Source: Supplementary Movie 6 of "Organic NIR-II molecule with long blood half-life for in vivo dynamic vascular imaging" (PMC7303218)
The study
The authors made LZ-1105, a small fluorescent dye that absorbs and emits beyond 1000 nm (NIR-II window), and tested it for imaging blood vessels and changes in them in living mice.

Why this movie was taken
It tests the dye for watching the blood-brain barrier. An anaesthetised five-week-old female nude mouse received LZ-1105 (5 mg/kg) and microbubbles intravenously, then 20 s of focused ultrasound (0.5 MHz, 0.6 MPa), a treatment used to open the barrier. The head is imaged through intact scalp and skull. Brightness is LZ-1105 fluorescence (for this dye: 1064 nm excitation, 1400 nm long-pass filter, 300 ms exposure); the dye circulates in blood, so signal outside vessels would mean leakage. Single panel. Labels read "Initial image", later "After ultrasound" with a clock in seconds (786.84 s in the last frame) and "× 20", probably playback speed. Red and green arrows mark two sites; the text does not explain these arrows. Frame interval not stated for this movie; no scale bar visible.

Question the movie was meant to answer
Does the distribution of dye signal in the brain change after focused ultrasound, and if so where and over what time?

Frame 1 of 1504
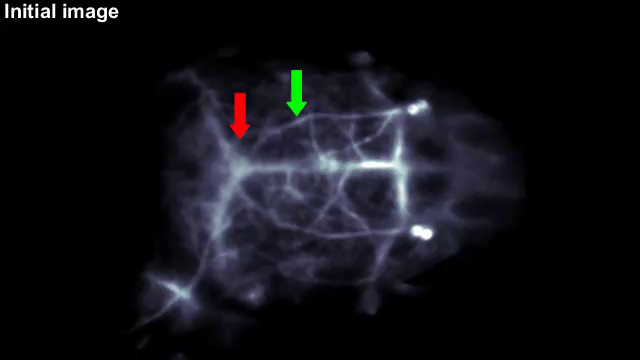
The system is the blood circulation over the mouse brain and the barrier that seals it from the tissue. Brain endothelial cells, joined by tight junctions, with little transcytosis and supported by pericytes and astrocyte endfeet, normally keep most blood-borne solutes inside the vessels. Blood drains from cortical veins into large dural sinuses, and LZ-1105 carried in plasma marks that path. The experiment asks whether the barrier loosens: in other work, microbubbles oscillating in an ultrasound field push and pull on capillary walls, opening junctions and raising transcytosis, often reversibly.

Before treatment, the dye is largely held in vessels. It outlines what is probably the superior sagittal sinus along the midline, splitting at the back of the head into the transverse sinuses, with a crossing venous channel toward the snout. Finer branches, cortical veins or possibly scalp vessels, keep distinct edges, and the areas between them stay dim. That faint haze need not be leakage, since unresolved capillary blood, scalp perfusion and scattering in skull could all produce it. The red arrow points beside the sinus junction and the green arrow at a long lateral vessel. Leakage should later appear as brightening between vessels and fading vessel contrast, though changing blood volume could mimic it.

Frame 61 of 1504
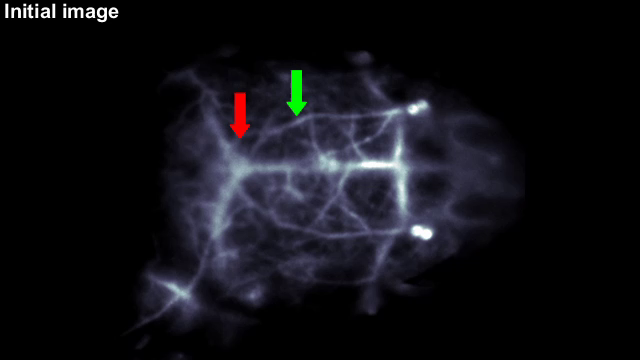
The circulation and barrier show no change here: LZ-1105 still marks the same sinuses and side branches, and the tissue between them, including around both arrowed sites, stays as dim as before. The fine vessels look slightly crisper, but their paths and relative brightness are the same, so this is probably video encoding rather than more blood filling them.

The label still reads "Initial image" and no clock is running, so this is probably one pre-ultrasound picture held on screen. In that case the steadiness does not show that the barrier kept the dye in over time, and it says nothing about slow leakage or clearance from plasma. It does fix the reference state: sharp-edged vessels on a dim background, against which any later spread of dye must be judged.

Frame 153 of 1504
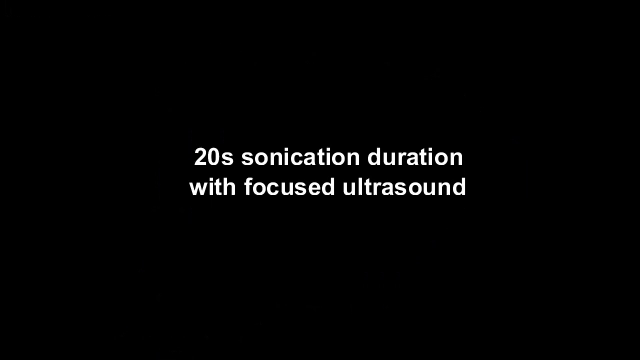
The brain vessels are now in the unseen part of the experiment: the movie replaces the image with a title card announcing 20 s of focused ultrasound, so the dark field is not loss of LZ-1105 from the blood. Up to the card the dye kept exactly the same sinus and branch pattern, which strengthens the reading that the baseline was a single held picture.

During sonication, in other work, circulating microbubbles swell and shrink with each pressure cycle, about half a million times a second at 0.5 MHz. That strains the endothelium and drives small fluid currents against it, which can loosen junctions, raise transcytosis and sometimes make vessels constrict briefly. Stronger bubble collapse can tear vessels and cause bleeding. None of this can be seen here. Because the response at onset is missing, the first image afterward may already combine early leakage with changed blood flow and some dye clearance.

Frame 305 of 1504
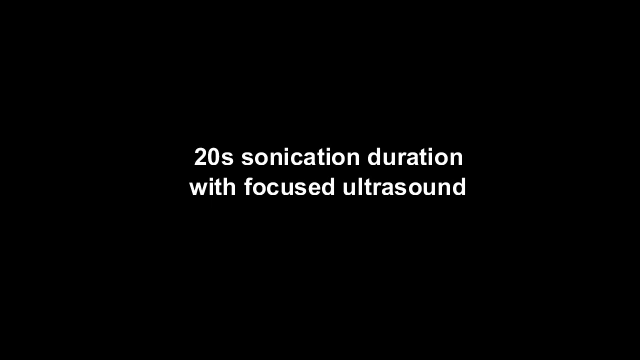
The brain vessels and their barrier remain out of view, because the same sonication card is still on screen, so this interval adds no evidence about where LZ-1105 is. The length of the card is editing time and cannot be matched to the 20 s of treatment or to any delay before imaging resumed.

That gap limits what can be concluded later. If the endothelium loosened, the dye would probably start crossing within seconds to minutes, driven by the plasma-to-tissue difference in concentration, while the same plasma pool was being cleared and microbubbles were disappearing from the blood. The first image after treatment can therefore show only the net result. The more telling evidence will be whether signal between the vessels keeps rising once imaging resumes, and whether it rises locally, as leakage at a sonicated site should, or across the whole head.

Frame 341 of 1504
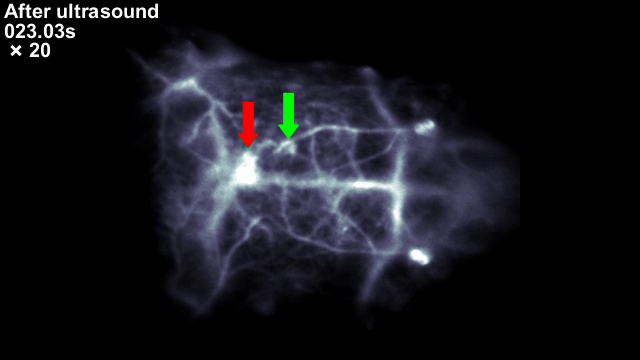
Dye-bearing plasma has probably escaped, or blood has pooled, at a focal site during the unseen treatment. Imaging resumes with an intense, compact LZ-1105 patch beside the sinus junction at the red arrow, where nothing was saturated before, and a smaller irregular patch at the green arrow along the lateral vessel. The rest of the head is also somewhat brighter than at baseline, in vessels and in the gaps, but keeps distinct vessel edges. That general rise could be dye, blood volume, pose or display scaling; the two patches stand out well beyond it.

Both patches are already present at 1–3 s, so their filling preceded this interval. By 23 s the saturated core of the larger one has lost about a quarter of its area while the whole head dims by roughly 6%, so part of that loss is shared. The green-arrow patch keeps its contrast against its surroundings.

Focal leakage fits sonication, but the images cannot separate loosened capillary junctions from a torn vein, a dilated vessel or blood pooled outside a vessel. Dural sinuses also lie outside the blood-brain barrier proper, so dye beside one may be in the meninges or scalp rather than brain.

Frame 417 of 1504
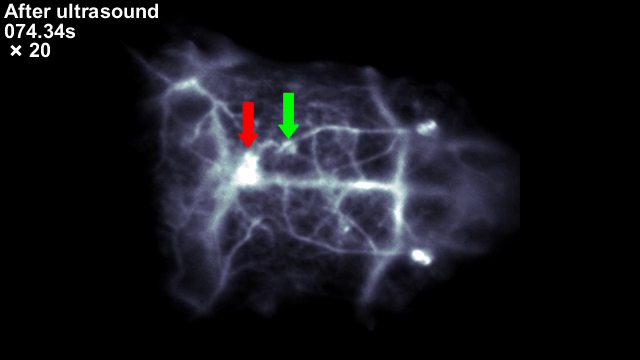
Any dye escape or pooling is proceeding slowly, if at all: from 23 to 74 s the LZ-1105 patch beside the sinus junction keeps nearly the same outline, and the smaller patch at the green arrow does not spread and loses only a little contrast. The cortical branches stay sharp and the tissue between them no brighter by a lasting amount, so no wider leak is evident.

This pause does not show that the barrier has resealed. A free small dye would probably diffuse only about 0.05–0.15 mm through tissue in 50 s, which blur from scalp and skull could hide. LZ-1105 is reported to bond to fibrinogen, a large plasma protein (PMC8358314), so the carried dye would probably move much less than that, and a clot could trap it. Saturation also conceals filling of the larger patch.

The sinuses hold their brightness, so plasma clearance is probably minor on this timescale and cannot yet test whether the patches outlast the circulating dye. Slight shifts near the eyes and snout are probably head movement rather than vascular change.

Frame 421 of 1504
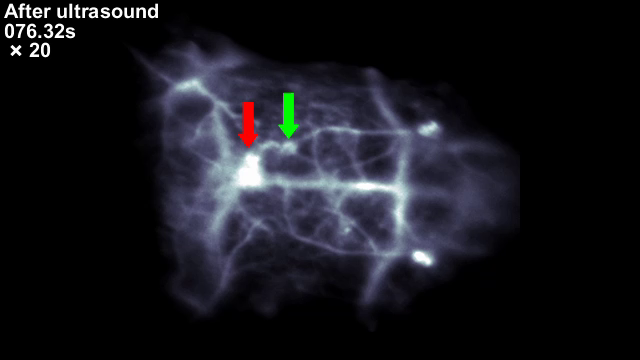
The circulation and barrier show no real change over these 2 s. The animal itself moved: the sinuses, cortical branches, both arrowed patches and the bright spots near the eyes shift slightly together toward the snout, and fine vessels smear along the same direction. A breath or small twitch under anaesthesia is the likely cause, since movement during a 300 ms exposure would blur the vessels.

The patch at the green arrow looks rounder and more compact, but its fine detail is lost along with that of neighbouring vessels, so this is not evidence that LZ-1105 spread or cleared there. The patch beside the sinus junction moves with the sinus and does not extend into the surrounding tissue. By the earlier diffusion estimate, escaped dye would travel only about 0.01–0.03 mm in 2 s, so the interval cannot distinguish slow leakage from stalled blood. The shift does support the earlier reading of head movement.

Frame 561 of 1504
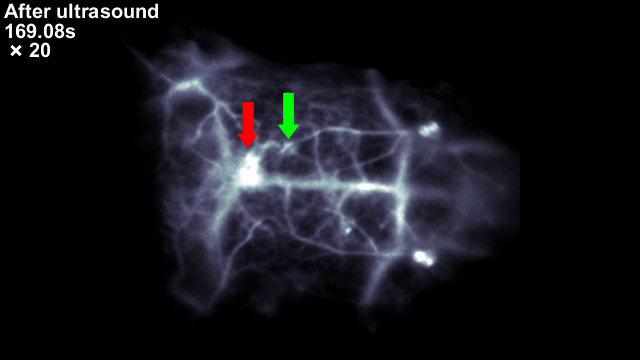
The smaller dye patch is receding: between 76 and 169 s the limb of LZ-1105 signal at the green arrow nearest the midline loses roughly a quarter to a third of its contrast over the surrounding tissue, and the site is reduced toward short strands joined to the lateral vessel. Some of the rounder shape at 76 s was motion blur, but the loss continues after about 92 s, once the vessels are sharp and the head is nearly still, so blur does not explain all of it. Dye may be draining from this spot, or a swollen small vessel may be relaxing.

The saturated patch at the red arrow behaves differently. Its core waxes and wanes with brief brighter, softer spells of the whole head and ends about as large as before, with no halo. The haze between vessels is slightly dimmer by 169 s, whereas the sinuses hold their brightness.

Steady fast leakage into brain should by now have begun to fill the gaps. Its absence favours an early, brief escape, although slow capillary leakage below the scatter limit remains possible.

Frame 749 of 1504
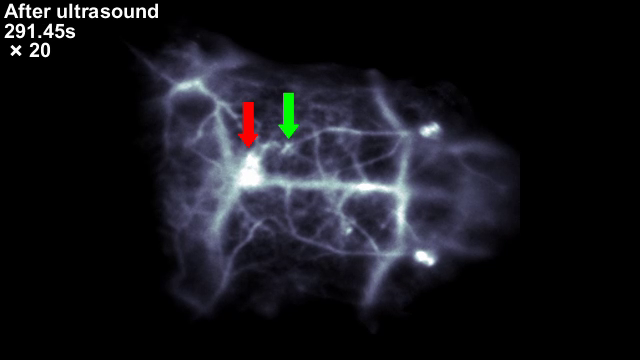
The circulation itself is steady, but the green-arrow site goes on losing dye: between 169 and 291 s the limb of LZ-1105 signal nearest the midline loses about another third of its contrast, while the strands remain joined to the lateral vessel. The head hardly moves, and the sinuses stay as bright as before, so this is a local loss rather than clearance from plasma.

The patch beside the sinus junction gains no halo. Its saturated core is smaller through much of the interval, by roughly a third at about 250–280 s compared with 169 s, then partly refills near 291 s as the whole head briefly brightens and softens. Such brightening recurs across all vessels and the gaps together, so it is probably slight movement, focus or illumination rather than new leakage.

Free dye could have moved about 0.1–0.2 mm in this time, but fibrinogen-bound dye would move much less, so a missing halo is weak evidence against extravasation. Fading in place fits dye draining away locally, or a swollen vessel relaxing, better than continuing escape. It does not show whether the barrier has resealed.

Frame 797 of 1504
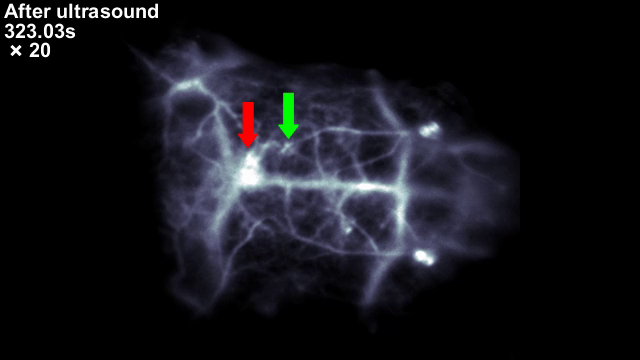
The vessels show no new escape of LZ-1105 from 291 to 323 s and no visible loss of it from the blood. The whole head dims by several per cent as it leaves a brief brighter, softer spell, and the saturated core beside the sinus junction shrinks with it, so most of that change is shared rather than local. The strands at the green arrow stay joined to the lateral vessel at nearly the same contrast, and a small bright point on a cortical branch across the midline, not arrowed, is equally steady.

Thirty seconds adds little to the test of diffusion. With the green-arrow site already weaker than when imaging resumed, entry of dye there has either ended or fallen below removal. Slow capillary leakage should eventually raise the gaps between branches, and these remain dim. Because the sinuses hold their brightness, the fading at the green arrow cannot be put down to plasma clearance.

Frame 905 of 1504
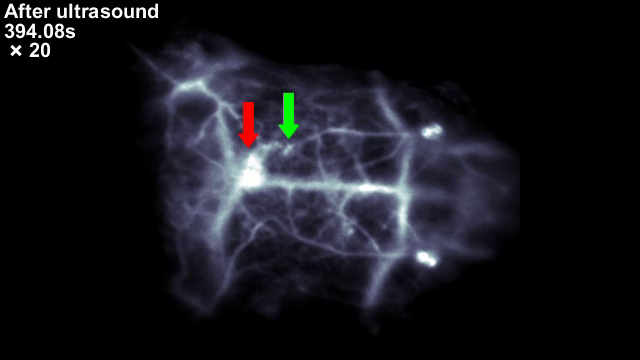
The sinuses hold their dye to 394 s while the smaller sites lose it. At the green arrow the limb nearest the midline keeps weakening, to roughly a third of its contrast at 23 s, leaving a short hook attached to the lateral vessel. The small bright point across the midline also begins to dim, already by 382 s and therefore before the larger head shift. The saturated patch beside the sinus junction gains no halo, and the gaps between cortical branches remain dim.

From about 385 to 394 s the head shifts toward the snout, carrying sinuses and arrowed sites together, and the whole image becomes brighter and softer. That movement can exaggerate the softening of the point and the strands, but it does not account for the decline that preceded it.

Free dye could have spread about 0.15–0.4 mm since imaging resumed, far less if carried on fibrinogen. Loss in place, with no halo, fits local drainage or relaxation of small swollen vessels better than outward leakage, although saturation and scatter could hide a narrow margin.

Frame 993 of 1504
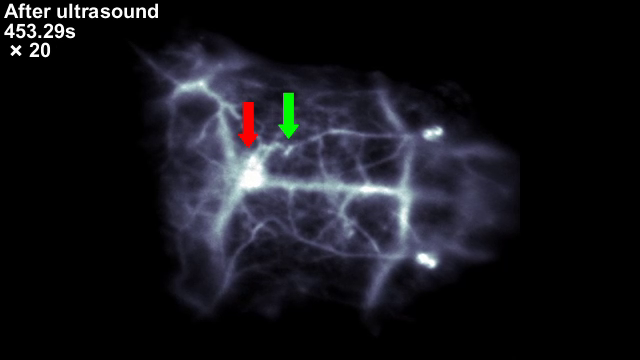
The arrowed sites are now nearly steady, with no visible new escape of LZ-1105 from 394 to 453 s. The cortical branches stay distinct against dim gaps, and the saturated patch beside the sinus junction keeps its core and gains no halo; slight changes in its upper part accompany a further small head shift. The strands at the green arrow look narrower and still lie along the lateral vessel, losing little more contrast, so the faster fading there has slowed. The small bright point across the midline continues to dim.

The steady sinuses make sense from the dye's reported circulation half-life of about 195 minutes (PMC8634436): plasma should have lost only about 3% since imaging resumed, and under 0.5% in this interval. The far larger loss already seen at the green arrow therefore reflects a local process, or a change in how that spot is viewed, rather than clearance from the blood.

Leakage into brain could show as spread from a site or as brightening of the gaps in place. Neither has appeared.

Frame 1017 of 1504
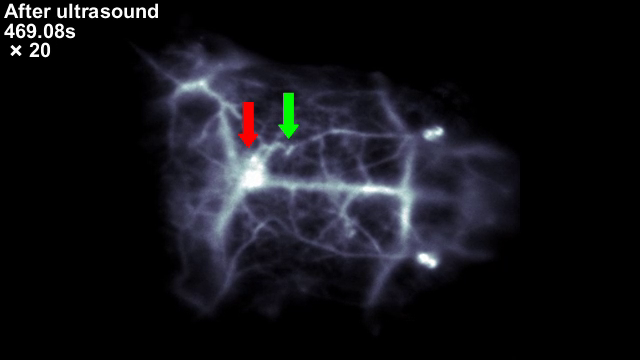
The arrowed sites show no lasting change over these 16 s, with no visible new escape of LZ-1105 and no clear loss from the sinuses. The cortical branches, the knot of small vessels across the midline and the strands at the green arrow keep their shape, and the gaps between them stay dim. The whole head dims by about a tenth as it leaves a brighter, softer spell, and the upper part of the saturated patch beside the sinus junction looks more mottled. Because the patch varies with overall brightness, this short change is not by itself evidence of dye washing out.

Capillaries leaking across a sonicated region would brighten the gaps in place, without a moving front, and that pattern is not visible either. Escaped dye held in place remains possible: in other work, 70 kDa dextran released by ultrasound stayed as confined clouds beside capillaries for up to 4 h (PMC7778596). The steady patch therefore still does not separate extravasation from blood in a confined space.

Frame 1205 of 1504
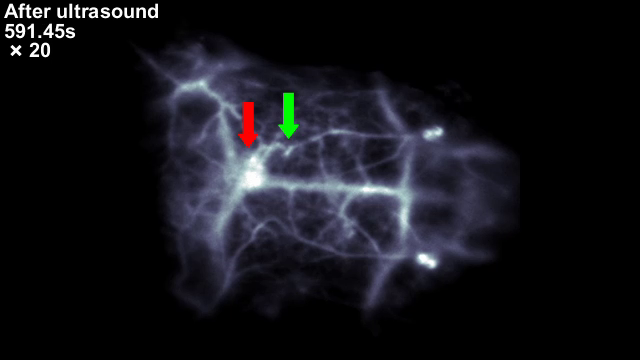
The patch beside the sinus junction is losing dye, or its blood pool is thinning: its saturated core is about a third smaller at 591 s than at 469 s, although the whole head is equally bright and sharp at those moments. It gains no halo. The core refilled partly during brighter, softer spells in between, so the comparison has to be made at matched brightness. The midline sinus is nearly unchanged, the strands at the green arrow still follow the lateral vessel at steady contrast, and the gaps between cortical branches remain dim.

In other work, an ultrasound-opened barrier reseals largely at once but stays leaky for a few hours, more so for small tracers (PMC9461249). Free dye could have spread about 0.2–0.5 mm by now, and the upper end should probably be visible beside a patch roughly a millimetre wide. If LZ-1105 travels on fibrinogen, it would cross and spread far more slowly, so weak capillary leakage could still be hidden by scatter and by dye within vessels. The result fits early escape followed by confinement and slow removal better than continuing fast leakage.

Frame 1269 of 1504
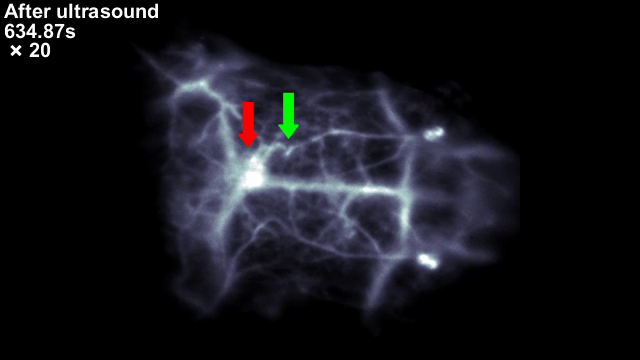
The vessels show no lasting new escape of LZ-1105 from 591 to 635 s and no loss from the sinuses. The whole head brightens and softens slightly toward the end, raising the gaps a little and enlarging the saturated core beside the sinus junction together. Because vessels and tissue change at once on both sides, movement, focus or illumination is a likelier cause than leakage. The strands at the green arrow stay joined to the lateral vessel.

Stopped flow does not by itself concentrate dye, so a patch brighter than the neighbouring sinus needs a thicker or shallower blood pool, or dye that has accumulated or become brighter through binding. A small haemorrhage, a swollen vein, early leakage bound in place, or a clot gathering fibrinogen-bound dye would probably fit better than simple stasis.

An arching bright band also links the patch to the strands and the lateral vessel, so the two arrowed sites may lie along one venous route or the space around it. The steady picture cannot distinguish dye inside that vein from dye tracking along its wall.

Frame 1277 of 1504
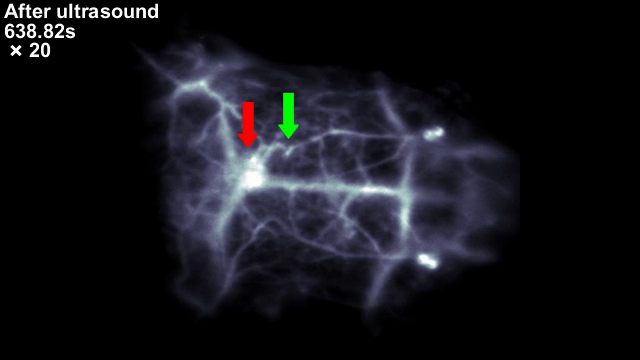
The vessels and barrier show no real change over these 4 s: LZ-1105 stays in the same sinuses and branches, and the arrowed sites neither spread nor fade. Near 637 s the cortical branches, the small-vessel knot across the midline and the strands at the green arrow all soften slightly, then regain their sharpness by 639 s. Dye that had leaked into tissue could not return to the vessels within 2 s, so this was probably a breath or small twitch blurring the exposure.

The recovery is useful as a comparison: leakage should soften edges or raise the gaps and then persist, whereas here both return to their earlier state. By the earlier estimate, free dye would move only a few hundredths of a millimetre in this time, so the interval cannot test slow leakage or separate a small haemorrhage, a swollen vein and bound dye beside the sinus junction.

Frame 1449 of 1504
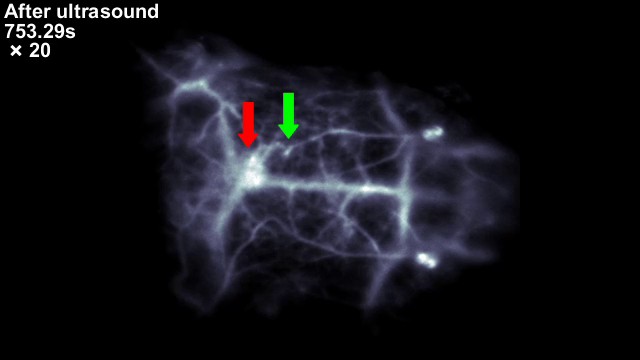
The patch beside the sinus junction recedes clearly from 639 to 753 s: its saturated core falls to less than a third of its earlier area, becomes mottled and gains no halo. A brief refill near 690–700 s accompanies a brighter, softer spell of the whole head. The last view is as sharp as the one at 645 s, so blur does not explain the loss. Because saturation hides the true brightness, a modest fall below the display limit can remove much of the core, and the amount of dye lost cannot be read.

The midline sinus hardly changes, its brightest stretch and the crossing channel dim by only a few per cent, and the gaps lose more than that. With a circulation half-life near 195 minutes (PMC8634436), plasma should lose less than 1% in this interval and about 5% since imaging resumed. Slightly weaker illumination may contribute, but a local decline is likely as well.

The strands at the green arrow still join the lateral vessel. More than twelve minutes without spread or rising haze favours early escape, or blood in a confined space, now being slowly removed. It does not prove that the barrier is closed.

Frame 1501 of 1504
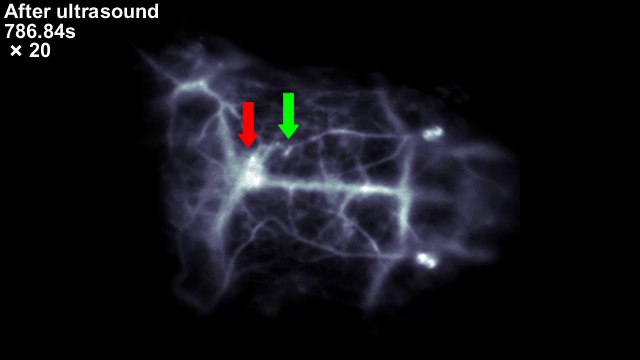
The vessels end the movie without new escape: from 753 to 787 s the reduced, mottled core beside the sinus junction holds its size, the gaps between cortical branches stay dim, and a small hook at the green arrow remains joined to the lateral vessel.

Overall, LZ-1105 distribution changed focally during the unseen treatment, before the first seconds on the clock, and then receded over 13 minutes. The green-arrow site lost about half its contrast, mostly before about 390 s. The saturated core beside the junction shrank by about nine tenths, most steeply after about 640 s. The sinuses lost at most a few per cent, close to what slow plasma clearance predicts, so both declines look local, although the haze between vessels also faded across the head.

That fits a brief, local vascular injury or barrier opening followed by removal of dye, or swollen vessels returning toward normal. A review of the study reads a bright spot that gradually disappears as barrier opening and recovery (PMC8634436). Without depth information or tissue sections, this movie does not show that dye crossed into brain, and fading of escaped dye is not itself proof that the barrier resealed.

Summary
Brain capillary endothelium, sealed by tight junctions, normally keeps most plasma solutes in the vessels, while cortical veins drain into the dural sinuses. Before treatment, LZ-1105 marked the sinuses and branching vessels, with dim tissue between them. Sonication itself was not shown. In other work, ultrasound-driven microbubbles strain endothelium and open the barrier.

When imaging resumed, a saturated patch lay beside the sinus junction and an irregular patch lay along the lateral vessel. Neither spread through 787 s; both receded. The lateral patch lost about half its contrast over the surrounding tissue, mostly before about 390 s, leaving a small hook. The saturated core shrank by about nine tenths: about a quarter in the first 20 s, little to about 200 s, then progressively, most steeply after about 640 s. The sinuses lost only 0–8%, close to the roughly 5% expected from a circulation half-life of 195 minutes (PMC8634436). Brief spells when the whole head looked brighter and softer recurred about every minute and were probably movement, focus or illumination. The system therefore showed an early focal change followed by local recession, consistent with local injury or barrier opening, then removal or confinement of dye.

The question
Partly answered. Dye distribution changed at two sites on one side: strongly beside the sinus junction and weakly along the lateral vessel. Frame 1 against frame 341 shows this. The rise happened off camera, before the first 1–3 s on the clock, so its onset and speed are unknown. Frames 341, 797, 1205 and 1501 show no outward spread and no progressive brightening, and recession at both sites. A review of the study reads the bright spot as leakage and its disappearance as barrier recovery (PMC8634436).

The movie does not show that dye crossed into brain: meningeal leakage, haemorrhage or a swollen vein could look similar. Fading shows loss of signal there, not resealing. The head also sits differently and is brighter overall after treatment, there is no unsonicated control, and saturation hides the patch's true intensity. LZ-1105 is reported to bond to fibrinogen (PMC8358314), so slow spread is expected even of escaped dye.

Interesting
1. Both arrowed sites recede while the sinuses stay bright. This could mean local washout, reabsorption or a swollen vein relaxing. Confidence is moderate to high that signal fell, since the lateral patch faded while the head was nearly still, but low for the cause. The haze between vessels also lost about 25–40%, so illumination or display could contribute. Unsaturated exposures normalised to sinus signal would test it.

2. The lateral vessel runs as a smooth arc toward the sinus junction before treatment, but as short, hooked strands and an arching band afterward. The vein may have constricted, clotted or torn, with dye tracking along its wall; in other work, constrictions after ultrasound typically lasted 5–15 min (PMC12486155). Confidence is moderate that the appearance changed, low for the cause, since head pose differs. Two-photon imaging of flow through a cranial window, then histology for red cells and fibrin, would separate these.

3. A small-vessel knot across the midline, not arrowed, has a bright point that brightens by about a quarter from 3 s to about 290–323 s, then falls below its starting level by 787 s. It could be a minor off-target vascular response or an ordinary vessel junction tilting through focus. Confidence is low. Sham sonication with fixed head pose, plus albumin or IgG staining of sections, would test this.

